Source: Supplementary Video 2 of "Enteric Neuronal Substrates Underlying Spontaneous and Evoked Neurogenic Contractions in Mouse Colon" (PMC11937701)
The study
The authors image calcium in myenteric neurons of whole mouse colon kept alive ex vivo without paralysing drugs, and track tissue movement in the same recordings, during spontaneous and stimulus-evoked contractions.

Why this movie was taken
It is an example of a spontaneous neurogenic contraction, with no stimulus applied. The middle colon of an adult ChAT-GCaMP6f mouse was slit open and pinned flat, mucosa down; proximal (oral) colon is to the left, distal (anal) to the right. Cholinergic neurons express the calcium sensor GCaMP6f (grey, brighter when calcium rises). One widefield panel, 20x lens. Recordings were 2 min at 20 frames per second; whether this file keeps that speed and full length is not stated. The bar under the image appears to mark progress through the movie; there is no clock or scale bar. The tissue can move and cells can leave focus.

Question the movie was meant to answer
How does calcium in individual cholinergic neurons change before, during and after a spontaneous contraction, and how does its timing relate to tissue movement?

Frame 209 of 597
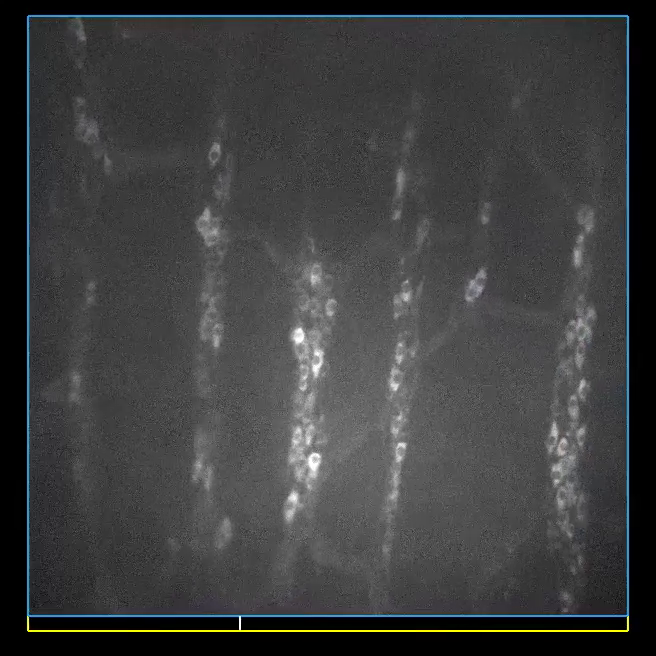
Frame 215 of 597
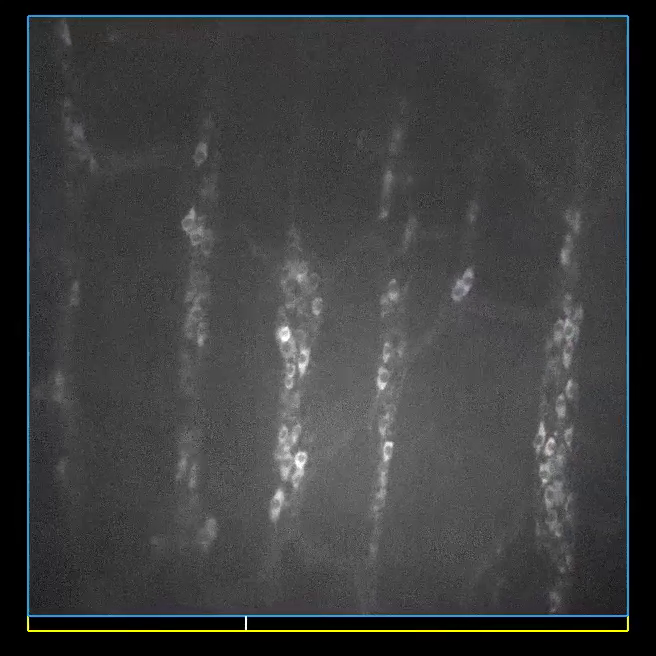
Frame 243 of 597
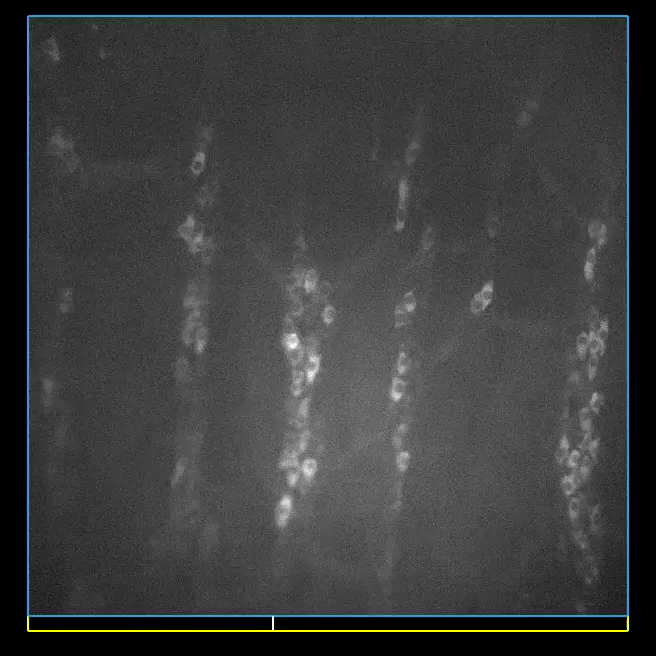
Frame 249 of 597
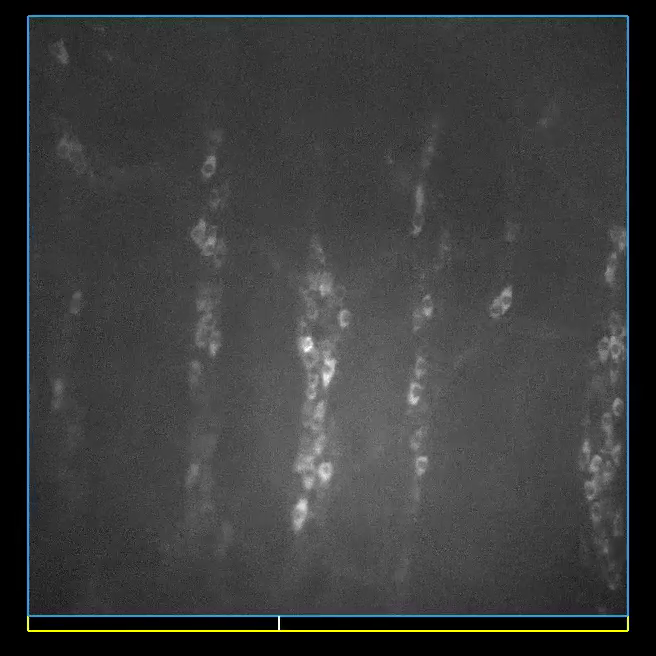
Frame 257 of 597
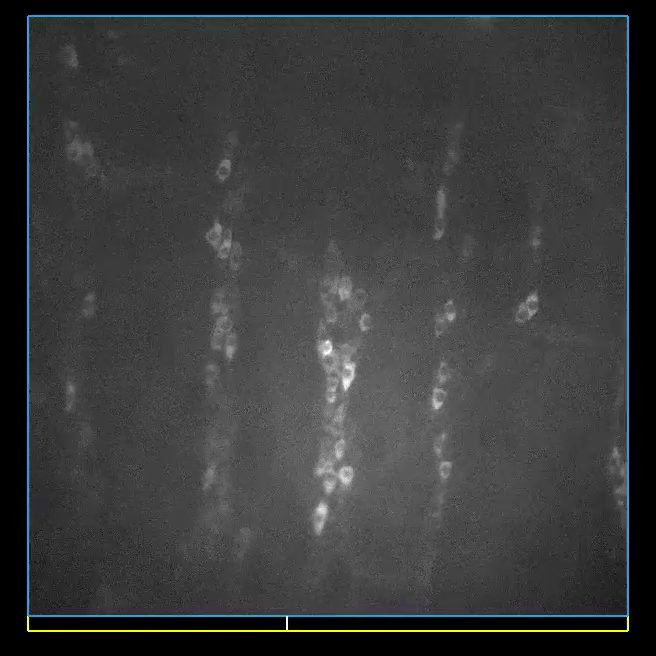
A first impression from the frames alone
Cholinergic calcium holds a second plateau through the lengthening phase and falls only as lengthening slows. Seen: calcium drops partway after its peak near frame 207. It then stays at more than twice the pre-burst level from about frames 243 to 275, although oral movement ended around frames 225-232. The steady fall starts at about frame 275, just after the anal movement slows, while the tissue stays near its most stretched. Inference: the late activity may follow the rate of stretch (rapidly adapting mechanosensitive neurons) or a separate lengthening motor programme, and not simply be a tail of the oral pull. Known: many myenteric neurons respond to stretch. A fixed-length burst that happens to end then, or slow calcium clearance, could look the same.

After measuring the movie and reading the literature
Late gut-neuron calcium not shown to track stretch
In one spontaneous contraction of mouse colon, excitatory nerve cells do stay active while the tissue lengthens back, but the dip before this late level is partly lost focus, and 4 of 4 measured cells in the next ganglion fade while their surroundings are still being stretched ever faster or fastest, so stretch speed is not shown to drive it.

What cannot be tested comes first: cause. No fixed-length, paralysed or imposed-stretch recording is among these files, and the movie holds one contraction.

The tissue is pulled anally, then sharply orally until about frame 227, then returns while neighbouring ganglia move apart. I tracked three rows of ganglia and measured calcium, focus and the gaps between rows.

The late activity is real: the anal-central ganglion reaches 2.7 times its early level at frame 205 and stays near 2.0-2.2 times at frames 243-280 while the tissue lengthens. The 'second plateau' is less secure, because the trough at frames 229-239 coincides with loss of focus; sharpness halves and recovers by frame 245. Part of the fall comes earlier, in better focus. Timing is mixed. In 5 of 10 cells calcium drops to 80% at frames 278-287, as the first reader said; in the other 5 it does so at 250-266, nearer peak lengthening. Calcium goes on falling after lengthening stops.

The stretch-rate idea meets an internal difficulty. In the next anal ganglion, 4 of 4 cells fade to 80% by frames 244-251 while the gaps on both sides lengthen at rates peaking near frame 253; illumination correction did not change this. In Videos 4 and 5 a late hump comes as the gap shrinks, and Video 3 keeps its late level with little gap change: coupling in 0 of 3. Those strains are small. Against my reading, calcium and lengthening rate do correlate within this movie (0.89 late in the reported ganglion, 0.55 over a wider window, 0.63-0.68 in the anal one). An earlier brief lengthening raised no clear calcium in the reported ganglion, but it was short, one side only was as fast, focus was changing, and one cell in the oral ganglion did brighten.

The simplest reading, an inference, is the sustained part of a network burst. The paper says early and middle cholinergic subtypes last most of the contraction, and Figure 4B already plots this ganglion with movement, including dip and late hump; its legend warns of cells leaving focus. Nearest outside work shows a biphasic calcium decline over about 30 s (PMC4639702) and motor-complex bursts persisting under paralysis at fixed length (PMC7418536).

So the description is mostly right and already plotted, the trough is partly a focus effect, and the mechanism is not supported. What remains is a weak lead: ganglia may stop in anal-to-oral order.

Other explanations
1. Stretch-rate responses explain the late level. For: G3 correlation 0.89, decay of 5 of 10 G3 cells at 278-287, known cholinergic mechanosensitive neurons. Against: 4 of 4 G4 cells fade near peak stretch rate; 0 of 3 other movies show coupling; mouse colon rapidly adapting neurons fire for about 0.5 s and are about 15% of cells, though slowly adapting cells exist. About 10% for the whole signal; a contribution from some cells is not excluded.
2. A separate lengthening motor programme. For: G2 and G3 activity overlaps lengthening. Against: same cells as the first peak; no coupling elsewhere. About 5%.
3. Slow calcium clearance. For: the late fall is smooth. Against: a roughly level stretch of about 3.5 s with fluctuations is not a plain exponential tail (indicator kinetics from established knowledge). About 5% as main cause.
4. Illumination or focus only. It accounts for part of the trough and could bias G4, which sits in a dimmer area; it does not make G3 twice baseline at frames 245-280, when sharpness is steady (0.36-0.40). About 5%.

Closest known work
Nearest: PMC11937701 (source, opened), which plots the same ganglion's cell traces with movement. Left as new: only the inter-ganglion strain measurement and the order in which ganglia fade, from one contraction.
PMC4639702 (opened): mouse colon GCaMP3 with motion tracking; an evoked complex shows calcium build-up over about 4 s and a biphasic decline over about 30 s (neurons and glia together); a small ChAT group rises over 3-7 s and then declines faster. Lengthening rate not compared.
PMC7418536 (opened): complexes lasting 33.8 s with about 2 Hz activity, and associated viscerofugal bursts, persist at fixed length under nicardipine. Same kind of test, but viscerofugal axons and muscle EMG, not ChAT cell bodies.
PMC3388088 (opened): rapidly adapting mechanosensitive mouse colon neurons, mostly cholinergic; local deformation, not natural lengthening.
PMC8355373 (abstract only): about 2 Hz long-range synchrony during propulsion.

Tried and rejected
The 0.89 correlation as proof of stretch-rate coding: rejected, since smooth declines correlate readily and circumferential shortening gives 0.98 in the same window. Vignetting as the cause of G4's early fade: illumination correction at two assumed camera offsets left the break at 236-237, but local focus was not corrected. Frame repeats: near-duplicates only at about frames 11-18. Some pixels reach 255 at the peak, so peak height may be underestimated. Cells G2a and G4t were noisy and left out of ganglion means (G2a reached 80% at 330, G4t at 243). An empty script was replaced by checks. In Videos 3-5 late gap changes are only about 2-8 px: a weak negative.

